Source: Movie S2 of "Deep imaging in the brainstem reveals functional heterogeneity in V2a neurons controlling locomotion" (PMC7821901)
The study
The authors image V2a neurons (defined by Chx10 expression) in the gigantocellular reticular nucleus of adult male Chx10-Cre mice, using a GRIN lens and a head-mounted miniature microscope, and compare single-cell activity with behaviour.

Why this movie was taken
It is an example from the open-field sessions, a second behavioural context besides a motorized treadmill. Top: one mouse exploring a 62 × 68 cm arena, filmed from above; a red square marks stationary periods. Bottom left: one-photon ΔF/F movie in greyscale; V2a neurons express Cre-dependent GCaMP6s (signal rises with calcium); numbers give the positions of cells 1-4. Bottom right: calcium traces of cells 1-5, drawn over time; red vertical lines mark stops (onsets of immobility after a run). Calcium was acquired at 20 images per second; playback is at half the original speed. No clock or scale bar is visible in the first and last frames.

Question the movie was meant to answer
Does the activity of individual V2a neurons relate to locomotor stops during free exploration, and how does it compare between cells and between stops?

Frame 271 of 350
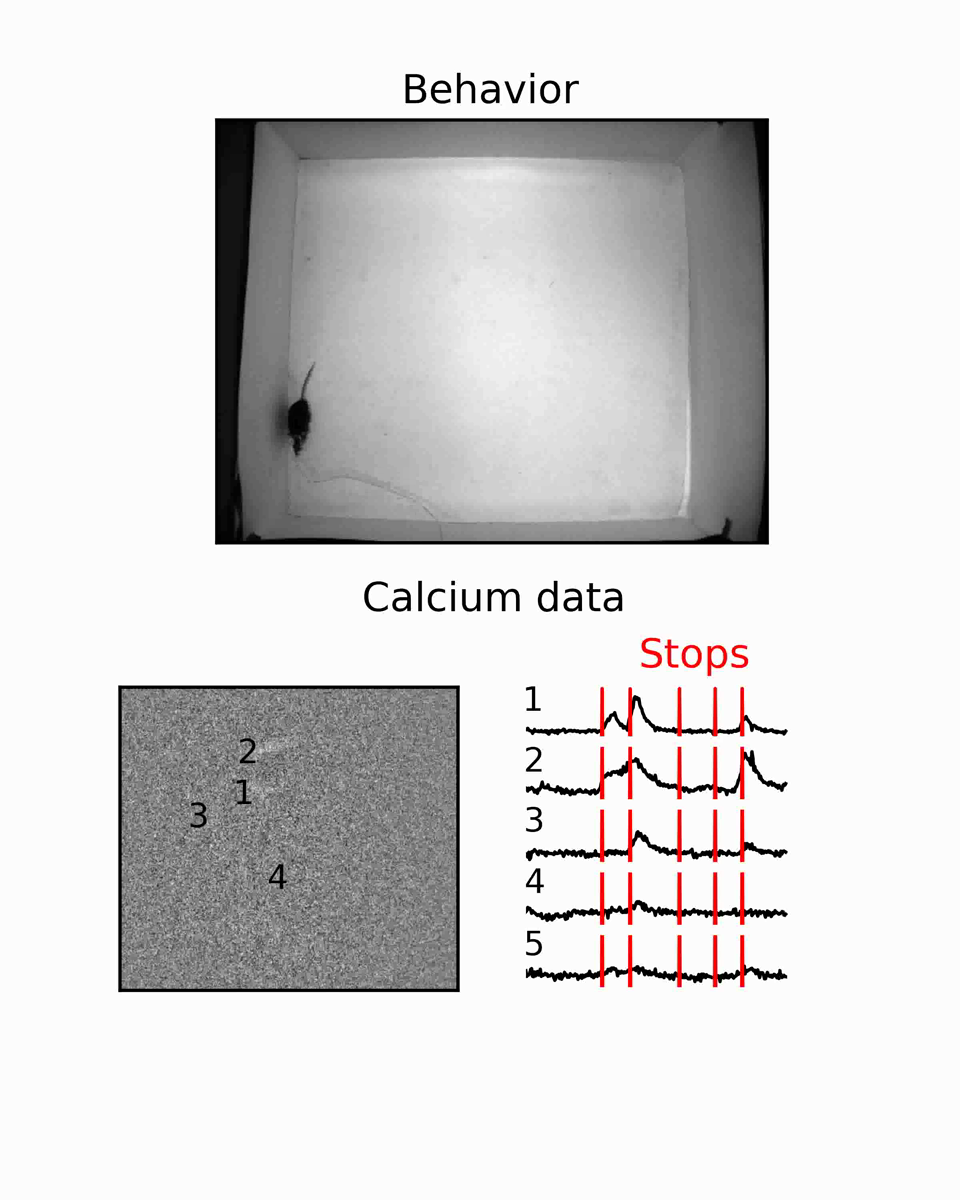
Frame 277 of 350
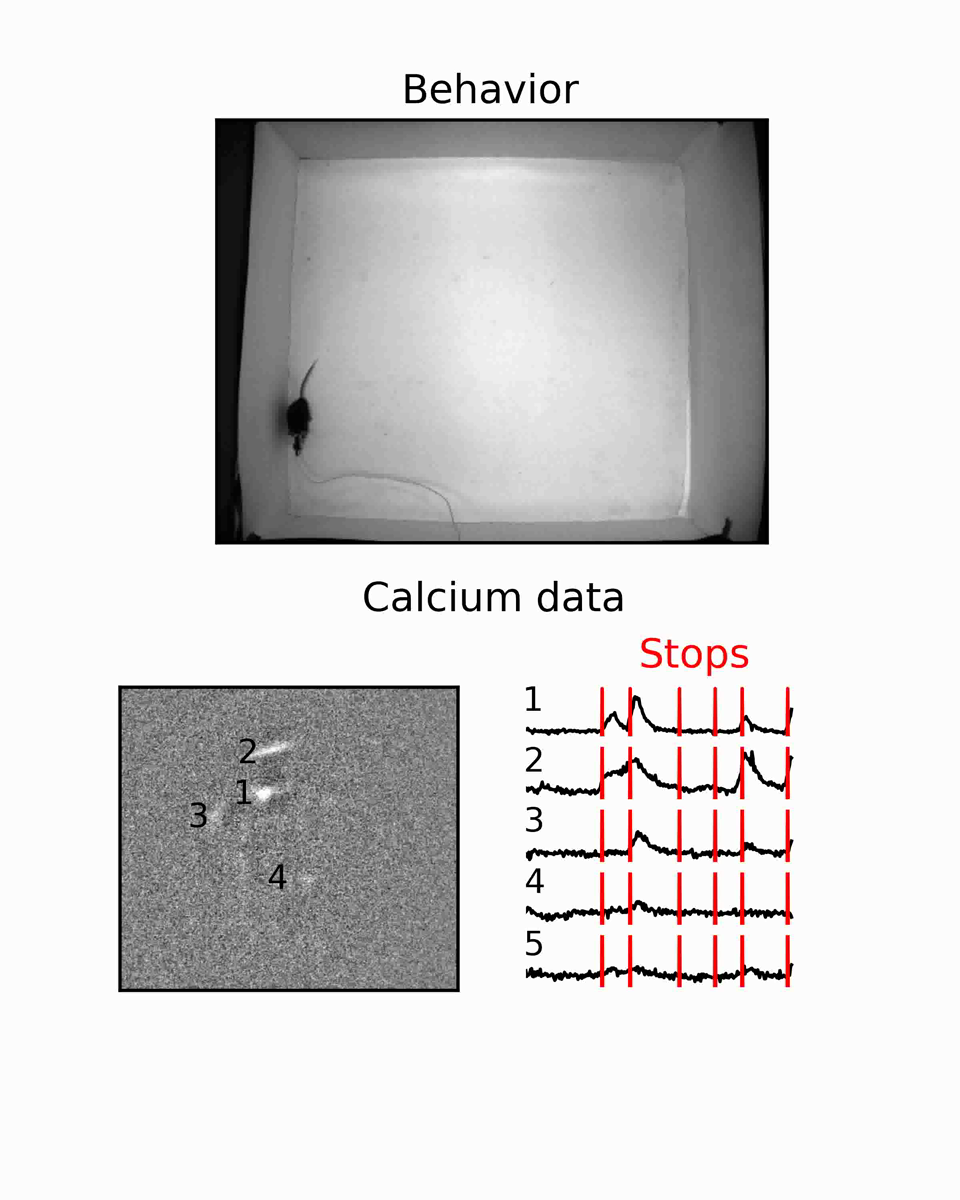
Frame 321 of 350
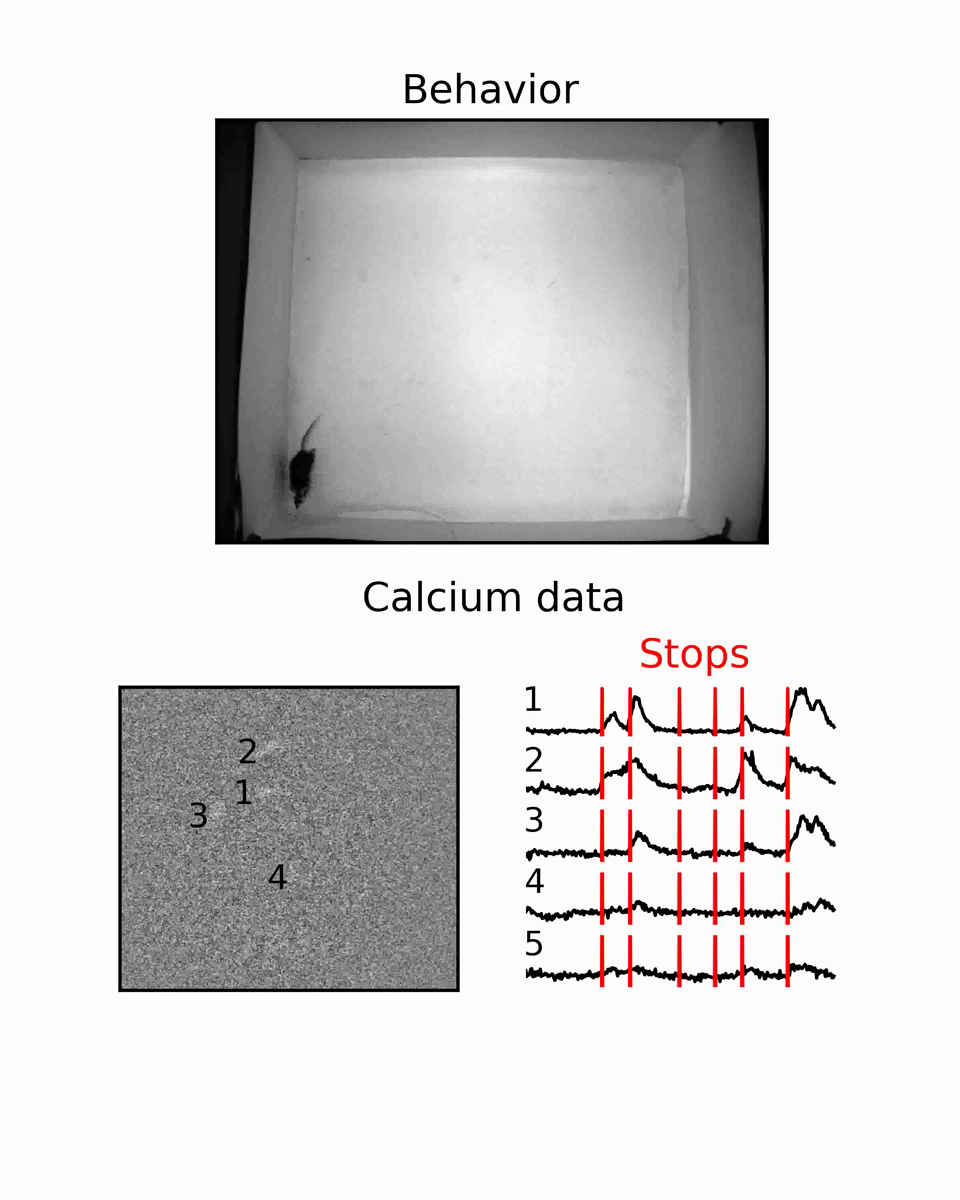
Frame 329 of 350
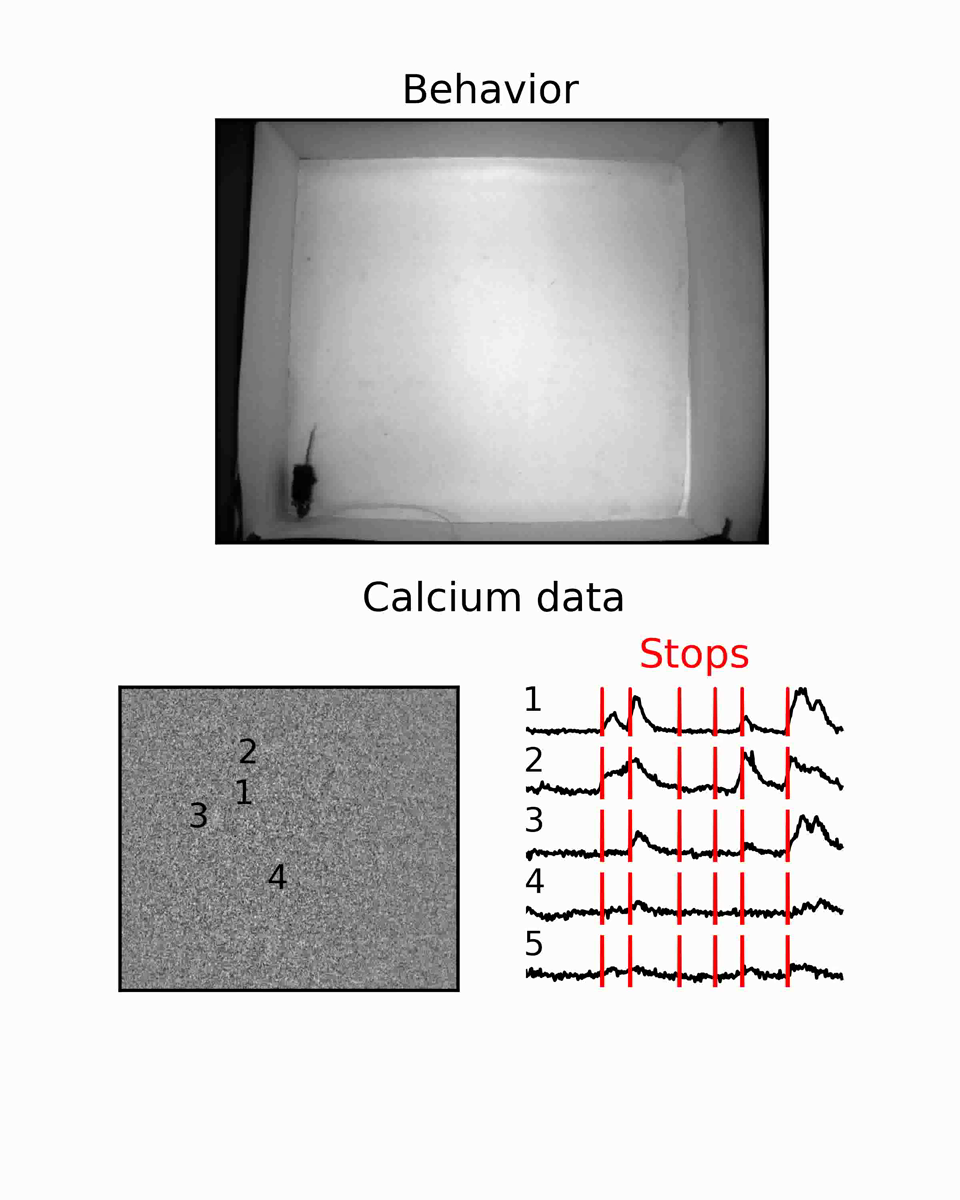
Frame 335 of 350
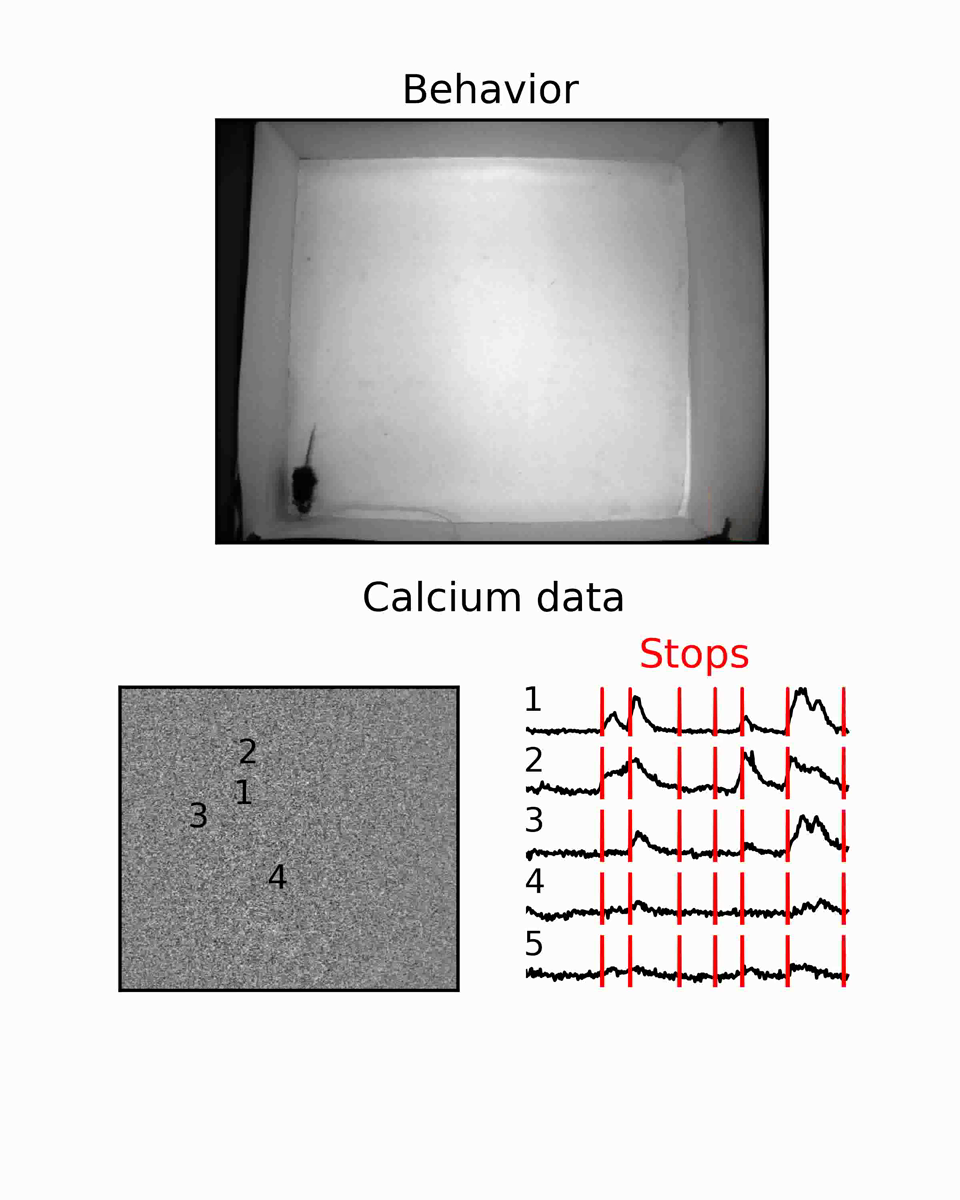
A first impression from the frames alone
Second burst within one pause, around a tiny shift that is not scored as a stop. Seen: after the largest peaks near frame 290, traces 1 and 3 dip and rise again as the mouse makes a very small forward shift and settles (about 290–305), and cell 4 makes its larger bump then. No new stop line is drawn. Established: indicator decay alone cannot make calcium rise again. Inference: the neurons may signal cancellation of an abandoned start, a micro-stop, not only the end of a run. The dip also shows that stillness does not need sustained strong firing.

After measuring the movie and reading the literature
Second neuron burst marks a tiny second stop
While a mouse paused, two brainstem neurons that often fire when it halts fired a second time as it turned its head, edged forward under a centimetre and settled, a moment the movie leaves unmarked but the paper's own figure marks as another stop.

The tests that would decide the cause, limb tracking and neck EMG over many events, cannot be run here. The repeat test went against a reliable signal: only 1 of 4 additional stops drawn in the paper's figure carries a second burst.

V2a neurons of the gigantocellular nucleus can halt locomotion, and some in this mouse fire when it stops. The first reader saw cells 1 and 3 fire twice in one pause and suggested they cancel an abandoned start.

The double burst is real in 2 of 5 traces. Trace 1 falls from 41 to 22 plotted pixels and recovers to 30; trace 3 falls from 36 to 25 and recovers to 34. Quiet stretches give rises of at most 2.0 and 3.6. Raw pixels confirm cell 3 (67 to 91 grey levels). Cell 1 is display-saturated, and cell 4's bump is absent from the bright spot beside its label. The field moves by about 0.2 pixel or less; a small motion contribution is not excluded.

The mouse moves about 4 pixels forward (roughly 0.7 cm) over frames 295-300, at most 3.6 cm/s, after and during a head swing of about 15 degrees. Calcium starts rising during the movement.

Fig. 3B changes the reading. It shows the same cells and stretch, and matching its lines to the seven movie stops leaves an additional stop line at fitted frame 302-303, on the second peak. The event is unmarked only in the movie. The shift is slower than the published run rule, so why it was marked is unclear.

The simplest account, at about 50%, is a second tiny stop with ordinary stop-related firing. Such firing is patchy: rises of at least 8 pixels follow 4 of 7 scored stops in cell 1 and 3 of 7 in cell 3, as the paper reports for single cells. Extra lines near frames 11, 37 and 346 lack a comparable burst. Movie S1 shows none by eye.

The chief rival strengthened on testing. All 3 positive head swings in the later half of the movie accompany rises in cells 1 and 3, while one later negative swing does not. Two of the three coincide with stops, so turning and stopping are confounded. Chx10 Gi activity does follow turns (PMC11001584). GCaMP6s at 20 Hz cannot order burst and stop. The dip is compatible with reduced firing in stillness, but Fig. S5 shows prolonged activity in longer stops.

Verdict: observation confirmed for one event in one mouse, already plotted and marked in the source; 'micro-stop' partly supported; 'cancelled start' not established.

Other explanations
1) Head orienting or posture, ~30%. For: in frames 208-346, all 3 of 3 head swings of at least 9 degrees in the positive direction (216-226, 262-272, 289-298) accompany rises in cells 1 and 3; negative swings at 283-291 and 313-322 accompany flat or falling activity in cell 1 (cell 3 still rose at the start of the first). Chx10 Gi activity follows ipsilateral turns (PMC11001584). Against: post hoc, crude head angle, and 2 of the 3 positive swings coincide with scored stops 5 and 6; a negative swing at 212-220 also overlaps a rise.
2) Spontaneous burst in a pause, ~12%. For: most tiny shifts evoke nothing. Against: two cells rise together with the shift.
3) Brain motion or focus, ~5%. For: a fitted shift explains more of the small difference map (R2 0.045) than pure gain (0.001), a check. Against: shift ~0.2 px or less; cell 3 rises at its centre without an annulus rise; faster runs at 245 and 259 give no transients. Fig. S2 shows rejected motion artefacts as sharp deflections.
4) Specific 'cancelled start' command, ~3%: no limb data; the mouse walks on from about frame 308.
5) Demixing artefact: unlikely for cell 3, possible for cell 4.

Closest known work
PMC7821901 (source, opened): same event, plotted and marked as a stop in Fig. 3B. Left as new: only the remark that this extra stop follows a <1 cm shift with a head swing, n = 1.
PMC11001584 (opened, passages): Chx10 Gi calcium follows ipsilateral turns by endoscopy and photometry; not related to stop events there. Supports the orienting rival; does not describe re-bursts in pauses in the passages read.
PMC10471498 (search opening only, not opened): activating pedunculopontine Chx10 neurons gives pause-and-play arrest; different nucleus, stimulation.
PMC6502437 (search opening only, not opened): optogenetics of glutamatergic GRN neurons at rest and in locomotion.
Searches returned no title or opening about V2a bursts at aborted starts.

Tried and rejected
Indicator decay alone: rejected, traces 1 and 3 and raw cell 3 rise again. Gross brain shift as main cause: rejected. Reliable coding of every tiny shift: rejected. Head-swing test: came out partly against my first reading, 3 of 3 positive swings accompany rises, so I lowered it. Failed tests: raw cell 1 (saturation), Movie S1 peak picking (stop lines). The trace spike near frame 197 is my extraction error at a red line.

